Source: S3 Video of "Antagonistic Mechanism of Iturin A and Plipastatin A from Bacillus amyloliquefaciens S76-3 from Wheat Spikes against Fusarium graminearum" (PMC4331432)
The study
The authors isolated a Bacillus amyloliquefaciens strain from wheat spikes, purified individual cyclic lipopeptides from it, and tested what each does to Fusarium graminearum, the filamentous fungus that causes Fusarium head blight of wheat.

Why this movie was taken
It is one of a set of three time-lapse movies of hyphae: one without any lipopeptide, one with iturin A, and this one with plipastatin A. F. graminearum strain 5035 (wild isolate) was used. Conidia were germinated for 6 h to give young hyphae, which were then kept with plipastatin A (100 µg/ml, half-strength YPG medium) for 6 h before filming began, with the medium placed on a glass slide. Single panel, greyscale transmitted light (apparently Nomarski optics), with no fluorescent marker. Filming lasted 200 min at room temperature. The real interval between frames is unclear, many frames in the file are repeats, and no clock or scale bar is visible in the frames seen.

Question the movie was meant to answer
How do the growth, branching and shape of the hyphae behave over time in the presence of plipastatin A, and in which parts of the hyphae?

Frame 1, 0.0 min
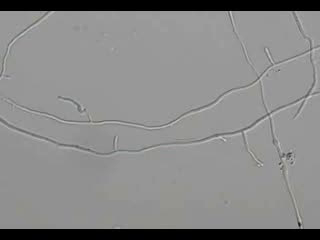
Each hypha of F. graminearum is a walled, septate tube that lengthens only at its tip. There, a cluster of secretory vesicles (the Spitzenkörper) normally supplies membrane and wall-building enzymes, turgor stretches the soft new wall, and older compartments behind can set up new tips as lateral branches. Plipastatin A, a fengycin-family lipopeptide, is known from other work to insert into membranes and, at sufficient dose, to permeabilise them. The movie asks whether that stops tip growth, redirects it into branching, or distorts or kills particular compartments.

After 6 h in the lipopeptide, the fungus still has long, slender hyphae, mostly smooth and of fairly even width, so the older walls have not collapsed. Several laterals are short stubs; one longer lateral forks at its very end, and another is kinked and knobbly. These shapes could mean that polarity at young tips is disturbed, but short branches may simply be new, and one frame cannot show whether any tip is growing. One hypha has a local swelling, and next to it dark granules cluster around the tube; these may be cytoplasm spilled from a burst side tip, or just attached debris. With no contents resolved inside the tubes, viability remains open.

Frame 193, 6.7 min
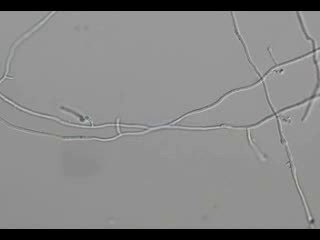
The hyphae show no measurable tip growth over this interval; what changes is their position. The lateral stubs, the longer lateral and the free tip of the neighbouring hypha keep about the same length throughout. This cannot yet show arrest by plipastatin A: in the paper's untreated movie, tips advance by only about one hyphal width or less in a comparable labelled time, so slow growth would go unnoticed here.

The abrupt change comes near the end, across a short break in the record. When the image returns, the lower long hypha has moved as a unit, carrying its stub with it, and lies across the upper one. Fungi cannot grow that way; fluid movement or a disturbed slide probably pushed it. The contact is therefore a crossing, with no evidence of hyphal fusion. The hyphae have bent without visibly breaking, so their walls hold, though that does not prove living cytoplasm.

The granules beside the swollen hypha are largely gone after the shift, and similar clumps come and go elsewhere. They were loosely attached material, which weakens my spilled-cytoplasm idea, although released contents could also wash away. The tiny stub that seems lost has probably rotated or left focus.

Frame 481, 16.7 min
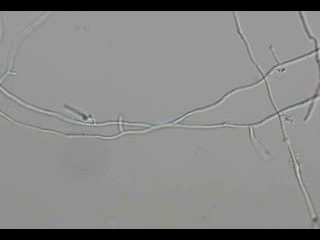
Tip growth is still not detectable: the lateral stubs, the free hyphal end and the lower tip of the steep hypha keep their lengths relative to their parent hyphae, and no new branch emerges. This is weaker evidence of arrest than it looks. In the paper's untreated movie, young branches advance by only about one hyphal width over a comparable labelled time, and the tilt of these laterals could hide that much. Plipastatin A may have slowed vesicle delivery or turgor-driven extension at the tips, but this interval cannot tell slowing from arrest, or arrest from death.

The outer half of the longer lateral fades, almost vanishes, then partly returns. That reversal points to a branch tilting out of focus, not lysis. The apparent widening of the steep hypha also varies with focus, so I would not call it swelling.

The two long hyphae stay crossed without visible fusion, and their older walls remain continuous. Some granular clumps now stay beside the hyphae, so not all of this material is loose.

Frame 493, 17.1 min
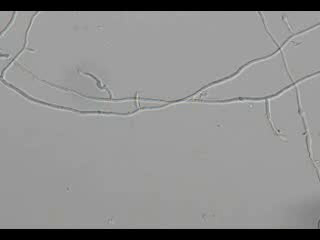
The hyphae show no tip growth or new branch that this short interval could reveal. The whole field jumps abruptly, so the slide or stage was moved and refocused; each lateral keeps its position on its parent. Apparent gains in lateral length are better explained by focus and tilt.

The refocusing does clarify shape. What looked like a dark rod beside the upper long hypha is a single lateral with a tight curl partway along, which suggests growth that changed direction before filming. The longer lateral opposite now shows a pale, pointed end with a dark granule lying beside it, so part of the fork I described may be attached material. Both shapes are consistent with plipastatin A disturbing polarity near the tips, though only tentatively.

At the far end of the network, away from the steep hypha, the lower long hypha meets another upright hypha, one carrying a short peg, at a sharp bend, while the upper long hypha passes across it. The upper hypha there looks thin and faint, but it was thick moments ago, so this is defocus rather than wasting or emptying. The older tubes remain continuous; viability is still unresolved.

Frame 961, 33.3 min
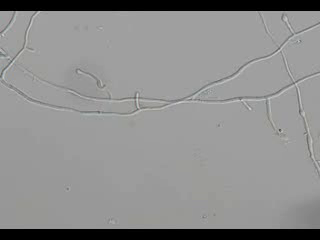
The fungus begins to swell at one young tip. The lateral near the steep hypha, a parallel-sided rod at the start of filming, now ends in a pear-shaped knob about one and a half times the stalk's width, and the knob becomes rounder during this interval while its length hardly changes. Expansion in width without extension would follow if wall material were no longer delivered to a sharp polar focus; that mechanism is a guess.

Other tips are quiet. The curled lateral, the stub crossing the upper hypha and the straight short lateral beside the long one keep their lengths. The straight one comes into view at its present length after being out of focus, so it is not an outgrowth of this interval.

With the field now steady, shape is easier to judge. The steep hypha has a discrete bulge that persists through changes of focus, so this is a real local swelling, though not one enlarging now. The long lateral's end looks pale and ragged, with a granule beside it, so a damaged tip is possible. Granular patches beside the hyphae stay put, so local leakage is possible again, but no burst is seen.

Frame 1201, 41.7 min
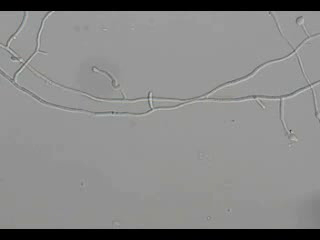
The fungus still shows no tip elongation or new branching, but some tips now seem to be swelling. The lateral near the steep hypha keeps its length while its end rounds up over several frames, from a small knob into a bulb clearly wider than its stalk. Focus may exaggerate this, but growth in width without length suggests lost polarity: turgor, or wall material delivered all around the tip, would expand a weakened wall evenly. If so, this tip still holds pressure, so its compartment is probably not fully permeabilised. How plipastatin A causes this is a guess.

The long lateral's end, pale and pointed before, now appears as a rounded knob with the granule attached. That fits a swollen tip better than the fork I described, though the change comes abruptly with refocusing, so I cannot time it.

The main tubes remain even and continuous, so the distortion is mostly at lateral tips. The granular patches by the crossing and near the bulbed lateral vanish with the final shift, which weakens the case for leakage.

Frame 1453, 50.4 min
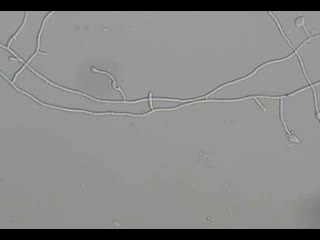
The fungus keeps widening at two lateral tips without lengthening them. The bulb near the steep hypha goes from about two to about two and a half times a hyphal width under steady focus, and the long lateral's end, a small pear tapering to a point, also becomes broader. Neither bursts nor collapses. Enlarging bulbs on intact stalks suggest these compartments still hold pressure against walls that yield evenly around the tip, although insertion of new wall all round would look the same.

Every lateral keeps its place on its parent, and the straight short lateral and upright stub keep their lengths, so distortion outpaces extension here.

Better focus shows the curled lateral as one continuous branch with a bulge at its bend, so my "tight curl" is probably at least partly a local swelling. The swellings sit mainly on laterals, consistent with plipastatin A disturbing polarity where wall was recently made.

The long hyphae fade and return with focus, and end up even and continuous, including the stretch that bears the first bulb. Nothing here indicates emptying, and viability remains unresolved.

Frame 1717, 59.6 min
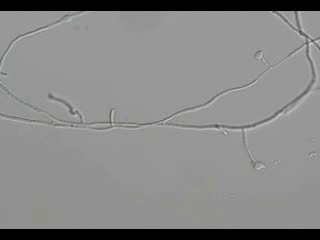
The compartment bearing the first bulb now fails. After the network shifts early on and the lower long hypha bows into a wide arc, the bulb near the steep hypha reaches its largest size, about two and a half hyphal widths, at roughly 52 to 54 min. It then shrinks, and from about 55 to 59 min the stretch of the upper hypha around its base becomes beaded and thin, losing about half its optical contrast while both neighbouring lengths stay thick. The thin stretch ends abruptly on each side. The likely reading is loss of turgor or contents from one compartment, with septa stopping the loss; in other fungi, wounding makes Woronin bodies plug septal pores (PMC5656841). Membrane damage by plipastatin A could trigger this, but no leak is seen.

The long lateral's bulb stays on its stalk without bursting, while that stalk becomes uneven in contrast, partly through defocus. No lateral clearly lengthens; the apparent shortening of a few fits tilting. The abrupt bowing of the lower hypha without breakage shows its wall remains flexible and intact. A rod, perhaps a conidium, and small clumps pass near the long lateral, so free material is present.

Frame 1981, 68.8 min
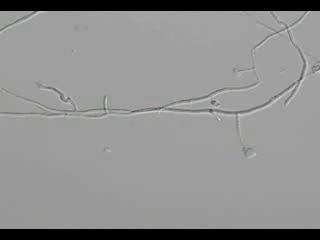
The emptied compartment of the upper hypha now gives way mechanically. The stretch carrying the bulb-tipped lateral stays thin and pale while its neighbours remain thick. When the network shifts abruptly at the end, the hypha folds sharply at both ends of that stretch instead of bowing smoothly. Pressurised tubes resist such kinks, so this segment has probably lost turgor between septa, which may be confining the damage. Its bulb is smaller than before and looks flattened, as a tip that has lost pressure would. Membrane permeabilisation by plipastatin A could cause this, though the septa and any leakage are not visible.

The long lateral's stalk also becomes paler and thinner than its parent hypha, but its bulb does not shrink, so these two branches are at different stages. The far hypha shows a rounded bulge near the edge of view, so a longer hypha can swell too.

The kinked hypha beside the steep one swings its free tip away from the lower long hypha, which it had overlapped. The lower hypha keeps a smooth arc, so the damage is local, not uniform.

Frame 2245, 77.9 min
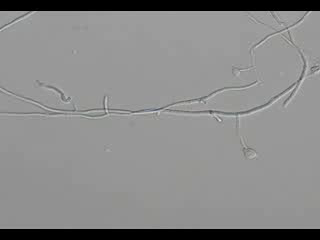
The long lateral's bulb keeps enlarging. It grows to nearly three hyphal widths, round with an inner contour, although its stalk has become pale and narrower than the parent hypha. The wall at this tip is therefore still yielding or being added to all round, with no extension in length. Cytoplasm may have withdrawn from the stalk into the bulb, but the contents cannot be identified, and the inner contour could be a vacuole, shrunken cytoplasm or an optical edge.

The short lateral beside it seems to lengthen and then shorten again as focus changes, so no outgrowth can be claimed here. A tiny stub stands out near the crossing; a peg was already visible there, and the rotated hyphae now show it in profile.

The folded stretch of the upper hypha stays kinked at both ends while its neighbours remain thick, still suggesting lost turgor or contents. The same hypha's far part goes from thin and faint to thick here, so focus alone can mimic thinning; the sharp folds are the better evidence. The gap now at one fold, like the gap in the long lateral's stalk, is probably defocus, not breakage.

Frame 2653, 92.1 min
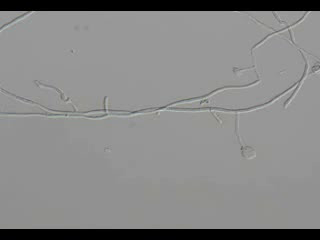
The long lateral's bulb continues to swell, reaching more than three hyphal widths, rounder than before, while the lateral gains no length. It neither bursts nor sends out a new tip, so growth at this branch has become expansion in all directions, consistent with polarity disturbed by plipastatin A. The stalk is continuous from parent to bulb and the curled lateral reconnects to its base, so the earlier gaps were defocus. The stalk nevertheless stays paler and thinner than its parent.

The straight short lateral is now slightly longer than at its best-focused earlier views, and the curled lateral's outer part has also extended a little. The gains are less than one hyphal width, so they suggest slow growth without proving it.

The folded stretch of the upper hypha can be followed between both folds, still thin while the neighbouring lengths stay thick through repeated focus changes. That strengthens the case for a compartment that lost turgor or contents, probably sealed off at its septa.

What looked like a small side structure on the upper hypha is a granular clump that shifts briefly toward the lower hypha and back. It is loosely tethered material, not a branch.

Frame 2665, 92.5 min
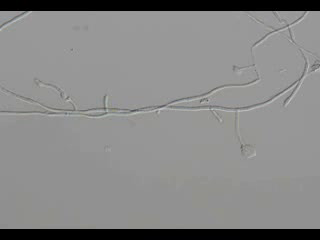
The fungus did not visibly change in this short interval. The whole network drifts slightly as a unit, and the laterals keep their lengths and attachments. Less than half a minute by the labels is far too brief to test growth or swelling.

The long lateral's bulb, several times wider than its stalk, looks more angular now. Its size holds and the stalk stays joined to it, so a slight focus change explains this better than collapse or loss of turgor. The pale stretch of the upper hypha remains thin between its two folds while the lengths on either side stay thick, still consistent with damage confined to one compartment. The granular clump between the two long hyphae moves with them, which supports loose attachment rather than fresh leakage. Whether the remaining compartments are alive is still unresolved.

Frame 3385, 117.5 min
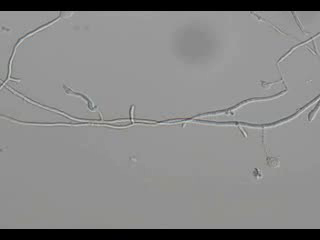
The long lateral's bulb first swells to its maximum and then shrinks. It reaches about four hyphal widths by roughly 109 min. Near 111 min a dark round body meets the stalk; moments later a dark clump covers the bulb as the branch sways. When the clump lies beside it, the bulb is reduced to about three widths, with a wrinkled interior, and stays that size. The bulb has probably lost turgor or part of its contents. Contact may have ruptured an overstretched wall or merely coincided, and since the dark body appears first beside the stalk, the clump is likelier drifting material than expelled cytoplasm. The stalk was already pale beforehand and now looks thin and dotted at some focus levels.

The straight short lateral has meanwhile lengthened to about five hyphal widths, roughly one more than early in filming, while the upright stub keeps its length. Tip growth is therefore slow rather than fully arrested. The far hypha and side branch that appear as the field shifts are not outgrowths.

The folded stretch of the upper hypha stays narrow even when refocusing makes its neighbours thick and dark, favouring a collapsed compartment behind intact septa.

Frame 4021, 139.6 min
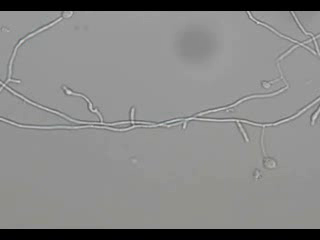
The fungus is still extending at a few tips, slowly. The straight short lateral gains close to one hyphal width over about 22 labelled minutes: its tip swings back and forth with focus and drift, but each matched focus finds it farther from its base. The stub near the crossing also becomes a longer, slender peg. The upright stub does not lengthen, so the gain is not a general change of view. At the end of the curled lateral, better focus shows a small swelling with a narrow tip beyond it.

Both large bulbs have stopped enlarging and sit on thin, pale parts: one on the long lateral's stalk, the other on a branch of the folded stretch. Even in better focus these parts stay narrower than neighbouring tubes. Since both were of ordinary width earlier, they have become thin, rather than having grown narrow. Perhaps plipastatin A weakened these tips until they swelled and failed, with septa protecting the parent cells, although no leakage is visible.

The long lateral's bulb keeps its reduced size and inner contour. The nearby clump holds its position, so it is settled or tethered; its origin is unknown.

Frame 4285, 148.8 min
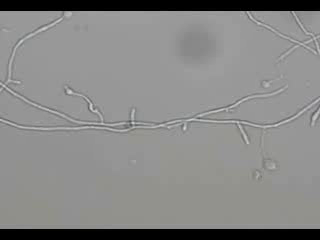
The fungus extends only slightly and starts to round up at new places. The straight short lateral gains at most about a quarter of a hyphal width at matched focus and is still an even rod. The stub near the crossing, slender before, now has a rounded end, and the far hypha shows the first slight thickening partway along. The curled lateral keeps its length, bends and small terminal swelling. These are early, small changes, but they suggest that growing ends are moving from slow extension to sideways expansion.

The long lateral's bulb keeps its size. At one focus its interior looks coarsely grainy and the stalk becomes a row of dots; later both look smoother. That could be clumped remnants of cytoplasm, but optics can also produce dots in so thin a tube. No material is seen leaving it. The clump beside it turns dark and pale without moving, and dark granules appear abruptly at the base of the upright stub with a focus change, so both are probably attached material.

At the end, the folded stretch nearly vanishes together with the thicker hypha next to it, so this is defocus, not breakage or fresh collapse.

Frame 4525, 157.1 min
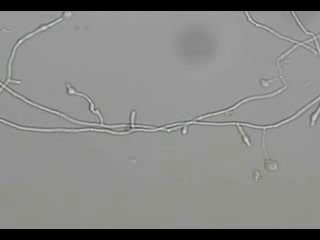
The fungus begins a new swelling just behind a growing tip. The straight short lateral, an even rod at the start, gains a bulge a short way behind its narrow end and lengthens only slightly. The same focus showed no bulge about eight labelled minutes earlier, so this is newly yielding wall rather than an old swelling revealed. Because the tip was already there, the side wall has widened behind an existing apex. Wall weakened below the tip, or secretion no longer confined to it, could do this; the movie cannot say which. The stub near the crossing and the middle of the far hypha also bulge more clearly.

The folded stretch of the upper hypha returns in full, confirming that its disappearance was defocus. It is again thin between two sharp folds and still bears its bulb-tipped branch, while the neighbouring length is thicker, so a compartment that lost turgor or contents remains the better reading.

The long lateral's stalk goes from dotted to a smooth, continuous tube, and its bulb from grainy to smoother at unchanged size. The dots therefore depend on focus, which weakens my suggestion of clumped cytoplasmic remnants.

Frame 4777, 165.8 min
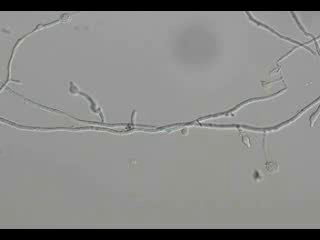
The fungus now swells at several sites, and another compartment appears to fail. The straight short lateral's bulge widens a little further behind its narrow tip, and the stub near the crossing ends in a rounder knob. The far hypha, a main tube, enlarges its bulge partway along and carries a rounded swelling nearer the edge of view. Right at the end, the length of that hypha between the bulge and its bend drops abruptly to about half its contrast, while the parts on either side stay thick. A focus step coincides, so loss of turgor or contents there is suspected rather than proven. If real, it repeats the pattern of the first bulb: swelling first, then thinning of a bounded length.

A dark, ring-like body appears abruptly at the upper fold of the collapsed stretch, then changes shape and position against it. It looks like loose or tethered material rather than a new branch, though contents escaping at the fold cannot be excluded.

The upper long hypha's other end turns thread-thin, recovers its full width, then thins again, showing how strongly focus mimics emptying. The folded stretch stays thin throughout. The large bulb's graininess varies with focus, so it does not demonstrate lysis.

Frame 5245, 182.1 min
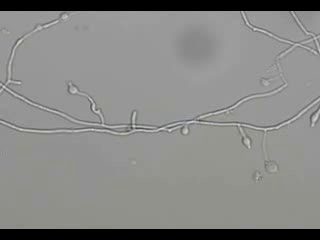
The fungus keeps ballooning while extension nearly stops. The straight short lateral's swelling widens from about 7 to 8.5 units where the stalk is about 5, yet the lateral gains hardly any length. The curled lateral's swelling and the knob near the crossing also enlarge, and so does the free end of the kinked hypha beyond the long hyphae. The straight and curled laterals and that free end share one shape: a rounded swelling with a short, narrow tip beyond it. The straight lateral was an even rod before, so there the swelling formed behind an existing tip. The extreme apex may have stiffened or stopped while wall behind it still yields to turgor; the knob near the crossing has no such tip.

The thinned length of the far hypha stays thin when focus returns to its earlier setting, so it was not a focus effect, and its bulge has become a little smaller. Loss of turgor or contents between septa is now the better reading. The long lateral's stalk and the folded stretch also stay thin and pale.

The long hypha that looked thread-thin regains full width, and the far rounded swelling changes from grainy to smooth, so both of those were focus effects.

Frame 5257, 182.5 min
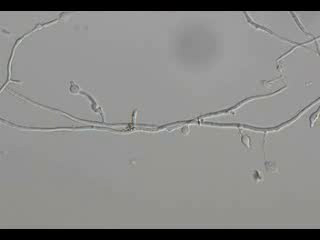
The fungus shows no tip growth or new branch, but less than half a minute by the labels is too short to test growth. The large bulb loses its outline, leaving a faint grainy patch at the end of its thread-like stalk. Alone, that could suggest lysis, but contrast changes in the same step along every hypha and the clump beside the bulb darkens in place, so refocusing is the better explanation. The folded stretch breaks up for the same reason.

The straight short lateral and the curled lateral keep their swellings and narrow tips, now with clear outlines and pale interiors, which supports real ballooning of the wall. The short lateral's stalk now looks thread-thin although it looked bright and solid a moment before, so brightness in one view is poor evidence of retained contents.

Dark granules stand out by the short upright stub and where the two long hyphae separate. They are probably attached material newly in focus; fresh leakage is not shown.

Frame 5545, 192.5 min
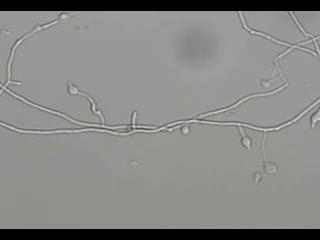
The fungus swells a little more while its tips no longer advance measurably over about ten labelled minutes. At matched focus the straight short lateral's swelling is slightly wider, now nearly twice its stalk, and the curled lateral's bulb is at least as large; the knob near the crossing and the upright stub hold their size. The ballooning seems to be slowing, though the change is close to what focus can produce.

The large bulb regains its outline as focus changes and keeps its size, so its near-disappearance was not lysis. The far end of the upper long hypha also returns from thread-thin to full width, whereas the thinned length of the far hypha beside its bulge does not.

Over several steady frames, the main hyphae, the straight short lateral and the small swollen tips look bright and solid, while the large bulb, its stalk, the folded stretch and that thinned length stay pale. Light passing through dense cytoplasm would give that difference, so these parts have probably lost contents or turgor while their walls remain, although a difference in depth could still contribute.

The dark granules where the long hyphae separate fade without visibly dispersing, so they do not indicate leakage.

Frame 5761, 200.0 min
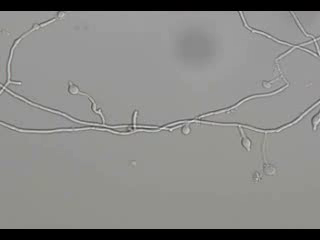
The fungus ends filming with neither measurable tip growth nor further swelling in this short interval: laterals, bulbs and knobs keep their lengths, sizes and bases within what focus allows. The extension and ballooning seen earlier have therefore slowed or stopped, although less than eight labelled minutes cannot distinguish the two.

The folded stretch of the upper hypha breaks into dark dashes, seems to detach at its lower fold, then rejoins in the same place as focus changes, so it has not severed. Some of the dashes belong to loose material beside it. When its neighbours are bright and solid again, it remains thin and wispy. The large bulb's stalk now shows faint paired edges with a pale middle, as a walled tube without dense cytoplasm might, and the length of the far hypha beside its bulge is still thin. All fit local loss of contents or turgor, probably through damaged membranes, with septa perhaps protecting adjoining cells, but optics could produce paired edges.

The dark granule where the long hyphae separate returns to the same spot and fades again, which supports attached material rather than leakage. Whether the solid-looking compartments are alive or merely arrested remains unknown.

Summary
*Fusarium graminearum* hyphae grow where secretion and turgor extend soft wall at a tip, and septa separate the compartments behind. With plipastatin A, young ends here extend little and then balloon, one after another. The lateral near the steep hypha is a rod at 0 min, pear-tipped by 21 min and about two and a half hyphal widths across at 52 to 54 min; its bulb then shrinks as the hyphal stretch beneath it thins (55 to 59 min), and that stretch folds when the network shifts at 68.8 min. The long lateral's bulb enlarges to about four widths by 109 min and abruptly shrinks to about three near 111 min, as a dark clump touches it; its stalk had already paled by about 68 min. The straight short lateral lengthens from about four to almost seven hyphal widths between 21 and 174 min, then hardly more. It swells behind its tip from about 150 min, and the curled lateral's end, the knob near the crossing and the far hypha also swell. The far hypha thins beside its bulge near 165.5 min. Most long tubes stay even and continuous. Large displacements were mechanical.

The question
The movie answers this in large part. Extension is limited rather than wholly arrested: the short lateral gains nearly three widths and the stub near the crossing emerges and lengthens, while the upright stub does not grow and the long lateral shows no clear net elongation. In the paper's untreated movie, laterals gain roughly four to nine widths with even diameter, new branches appear and none balloons. The iturin A movie instead shows thick, distorted hyphae with many short bumps. With plipastatin A, distortion is concentrated at or just behind growing ends, with occasional bulges in main hyphae, and branching is not visibly stimulated. Swelling also fits other work on fengycins, which made *Alternaria* hyphae swell (PMC9130778). Three regions appear to lose turgor or contents. Uncertain timing, one field, possibly different magnifications and no viability marker prevent firm rates or proof of death.

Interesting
1. Swelling preceded thinning in three places, but differently. The first bulb shrank as its compartment thinned within minutes; the long lateral's bulb enlarged for about 40 min after its stalk paled. I am fairly confident of the order, less of the cause. Cytoplasm may have moved into the bulb, with septa confining each loss. Test with propidium iodide, cytoplasmic GFP and labelled Woronin bodies, which plug septal pores in wounded hyphae (PMC5656841).

2. The short lateral, the curled lateral and the kinked hypha's free end each swell behind a persisting narrow tip. In the short lateral the tip clearly came first. The subapical wall may yield while the extreme tip has stiffened or stopped. I am confident of the shape, but the mechanism is a guess. Test by imaging chitin synthase, actin and the Spitzenkörper, with calcofluor and osmotic support.

3. Neighbouring ends swelled up to about two hours apart, and the non-growing upright stub never did. Active wall growth may determine sensitivity. I am moderately confident. Test by recording each tip's growth before adding plipastatin A, in flow chambers with z-stacks, using labelled lipopeptide to check for unequal binding.

